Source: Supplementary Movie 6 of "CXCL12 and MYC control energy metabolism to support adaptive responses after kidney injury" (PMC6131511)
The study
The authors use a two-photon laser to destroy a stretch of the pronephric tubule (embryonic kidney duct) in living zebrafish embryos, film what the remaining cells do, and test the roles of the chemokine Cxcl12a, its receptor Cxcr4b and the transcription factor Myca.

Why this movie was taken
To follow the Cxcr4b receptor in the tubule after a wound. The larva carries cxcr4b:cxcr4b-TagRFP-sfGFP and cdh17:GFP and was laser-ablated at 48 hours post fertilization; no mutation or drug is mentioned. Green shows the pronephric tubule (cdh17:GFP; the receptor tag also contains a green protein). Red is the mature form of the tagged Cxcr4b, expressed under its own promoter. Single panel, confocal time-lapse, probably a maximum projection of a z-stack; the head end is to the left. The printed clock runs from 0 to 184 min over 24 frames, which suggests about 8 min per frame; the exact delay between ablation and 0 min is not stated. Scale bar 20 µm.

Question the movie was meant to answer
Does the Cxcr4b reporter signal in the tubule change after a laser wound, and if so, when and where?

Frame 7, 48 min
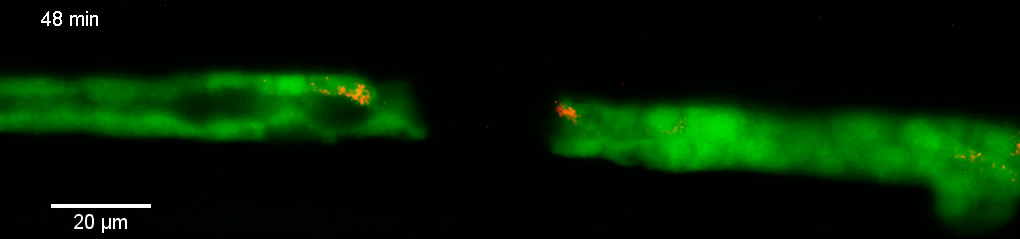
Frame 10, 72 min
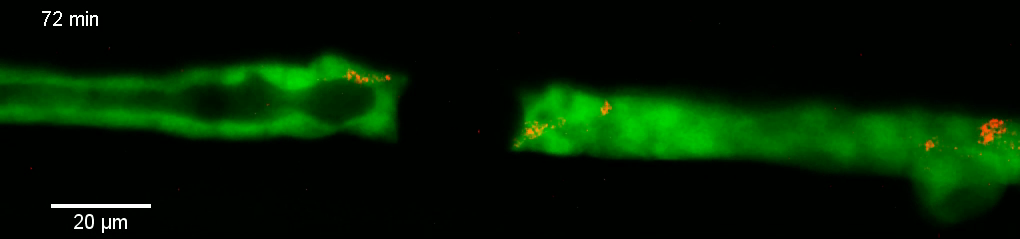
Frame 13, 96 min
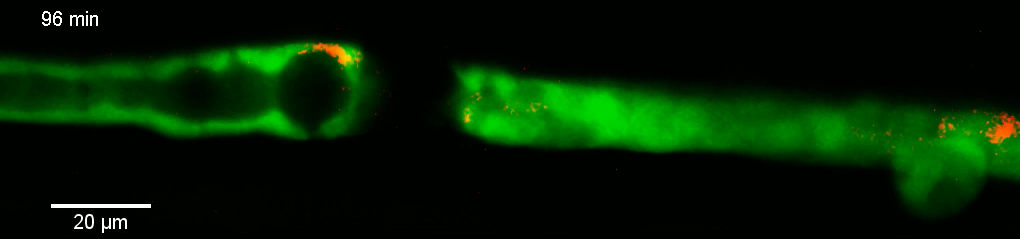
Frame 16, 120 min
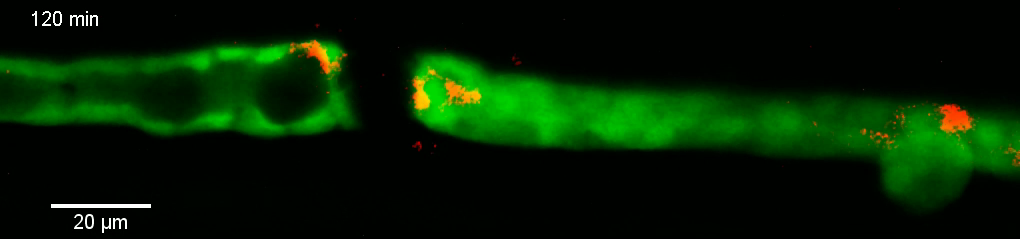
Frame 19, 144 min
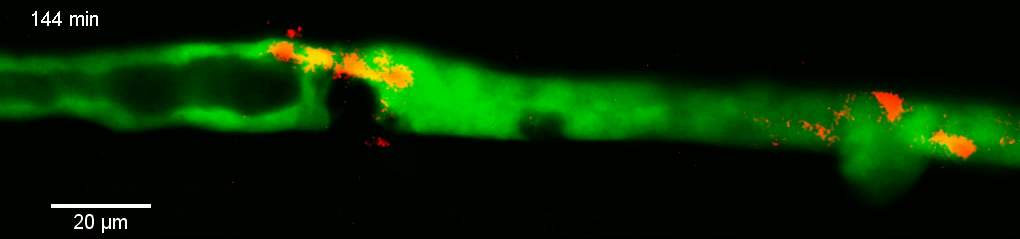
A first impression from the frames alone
Receptor accumulates on one side of the tube, and the first contact forms between the two receptor-rich corners. Frames show mature Cxcr4b building from 32 to 48 min in only one wall of the anterior stump and staying there through the retreat and ballooning. The posterior front becomes receptor-rich by 120 min, and at 136 min it sends a receptor-rich point toward that same side. By 144 min the bridge joins these two corners, while the receptor-poor side stays open until about 160 min. Cxcr4 guides leading cells in other tissues (known). A circumferential bias in Cxcr4b that chooses where the stumps meet is inference; a local Cxcl12a source or neighbouring tissue on that side could explain both. With one embryo, coincidence or a tilted tube is possible.

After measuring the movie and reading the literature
Cut kidney tube rejoins at its receptor-rich edge
In one zebrafish embryo (1 of 1 filmed with the receptor) the ends of a laser-cut kidney duct first touch at an edge rich in the migration receptor Cxcr4b, but the posterior end's receptor lay on the other side or the middle for most of the preceding hour, so this is a coincidence of place and not evidence that the receptor chooses where the ends meet.

The test that matters, whether receptor side predicts contact side across embryos, cannot be run: only one embryo shows both, with one contact event. What follows describes that embryo.

After a stretch of embryonic kidney duct is destroyed, the two stumps advance and rejoin. The anterior half of the claim is solid. In 14 of 14 frames from 32 to 136 min, 95–100% of red receptor pixels in the last 20 µm of the anterior stump lie in the image-upper half, at three thresholds, while their number grows from 17 to about 700. The red-only Movie 7 shows the same, but is the same recording.

The posterior half is weaker and mostly against the claim. Its front is upper-biased in only 4 of 13 frames with signal. From 64 to 112 min only 0–39% of red is upper, and at 120–128 min it is near-central. It is upper again (67%) only at 136 min, when a red-outlined point appears. Contact does form there: at 144 min the gap is zero at row 65 and about 50 px at rows 105–115; the lower side closes by 160 min. Upper and lower gaps were nearly equal at 136 min, so distance did not predict the side. Nor did the anterior receptor-rich corner lead: the receptor-poor corner was 9–11 px ahead at 120–136 min.

The modest reading is that cells at the advancing ends become Cxcr4b-rich and this embryo's first bridge ran through such a region. That is close to the paper's own statement that receptor accumulates in leading ends. A receptor pattern that chooses the side is untested. In Movie 1, a wild-type repair without receptor imaging, the first thin bridge also runs along one edge, the image-lower one; off-centre joining may not need a receptor bias.

Cautions: the red form is mature protein and partly display-saturated, so its rise need not equal new expression. Some red lies outside the tubule or in dark notches, so other cxcr4b-positive cells may contribute. Depth is uncertain: Methods describe maximum projections, yet an open lumen is visible.

The paper shows this embryo in Fig. 5a without commenting on side. Its mutants fail to repair, some with dorsal pouches, so a role in alignment stays plausible. My limited searches found no report of side-specific receptor and first contact in a severed tubule. The decisive test is receptor side before the final approach against contact side, in single planes across many embryos, with mosaic cxcr4b-mutant walls.

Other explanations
(1) Chance as the whole explanation, about 15%: n = 1; with the anterior side fixed, a two-sided contact matches half the time by chance, and the posterior match at 136 min is not independent because the pointed region is the red one. (2) Circumferential Cxcr4b bias selects the contact side, about 12%. For: anterior bias precedes contact by about 100 min; cxcr4b mutants (about 65% unrepaired by Fig. 4 bars) fail and cxcl12a mutants sometimes form dorsal pouches. Against: posterior side is not upper in 9 of 13 frames; the anterior receptor-poor corner leads before contact. (3) Shared local cue or substrate (Cxcl12a source, neighbouring tissue), about 8%. The corpuscle of Stannius bulges image-down here and normally sits dorsal, so image-up may be ventral: inference, and no Cxcl12a map around the gap exists. (4) Red from cxcr4b-positive non-tubule cells such as leukocytes, or internalised old receptor, about 5% as main cause, possible contributor: red outside green is 31 px at 88 min and 108–176 px at 136–152 min; a red body occupies a notch in the lower wall. Against: most bridge red overlies bright GFP (median 180 against ring 125). (5) Tilt or limited depth: not excluded; a visible lumen suggests few z-planes contribute, although Methods say maximum projections.

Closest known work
Nearest: PMC6131511 (opened): same embryo; receptor rise in leading ends, needed for repair. Left as new: only that the anterior red is one-sided and that the first contact falls on that edge, in 1 embryo. PMC4092191 (opened, passages): zebrafish tubule laser injury closed by two-way collective migration until sheets touch; passages read do not mention Cxcr4 or contact side. PMC9455417 (opened, passages): cites Cxcr4–Cxcl12 dependence of repair; no side. PMC9322613 (opened, no hit for Cxcr4 or protrusion). PMC6250424 (opened, passages): corpuscle of Stannius lies dorsal; orientation only. PMC6684839 (opened, one passage): Cxcl12/Cxcr4 in zebrafish neutrophils, basis for the leukocyte rival. PMC1847803 (search result only, not opened): cxcr4b in the migrating lateral line primordium, down in trailing cells; front-back, not around a tube.

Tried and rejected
Merge or colour artefact: rejected by red-only Movie 7. Threshold dependence: rejected for the anterior stump. Repeated frames: rejected. Upper gap already narrower: not supported; nearly equal until 136 min, half gaps 38 against 40 px, and at 120 min the lower gap was narrower (54 against 64 px). Stable same-side posterior corner: rejected. Using GFP loss under red to assign red to non-tubule cells: inconclusive; most wound-edge blobs have GFP as high as or above the ring, and the merged RGB codec mixes channels.

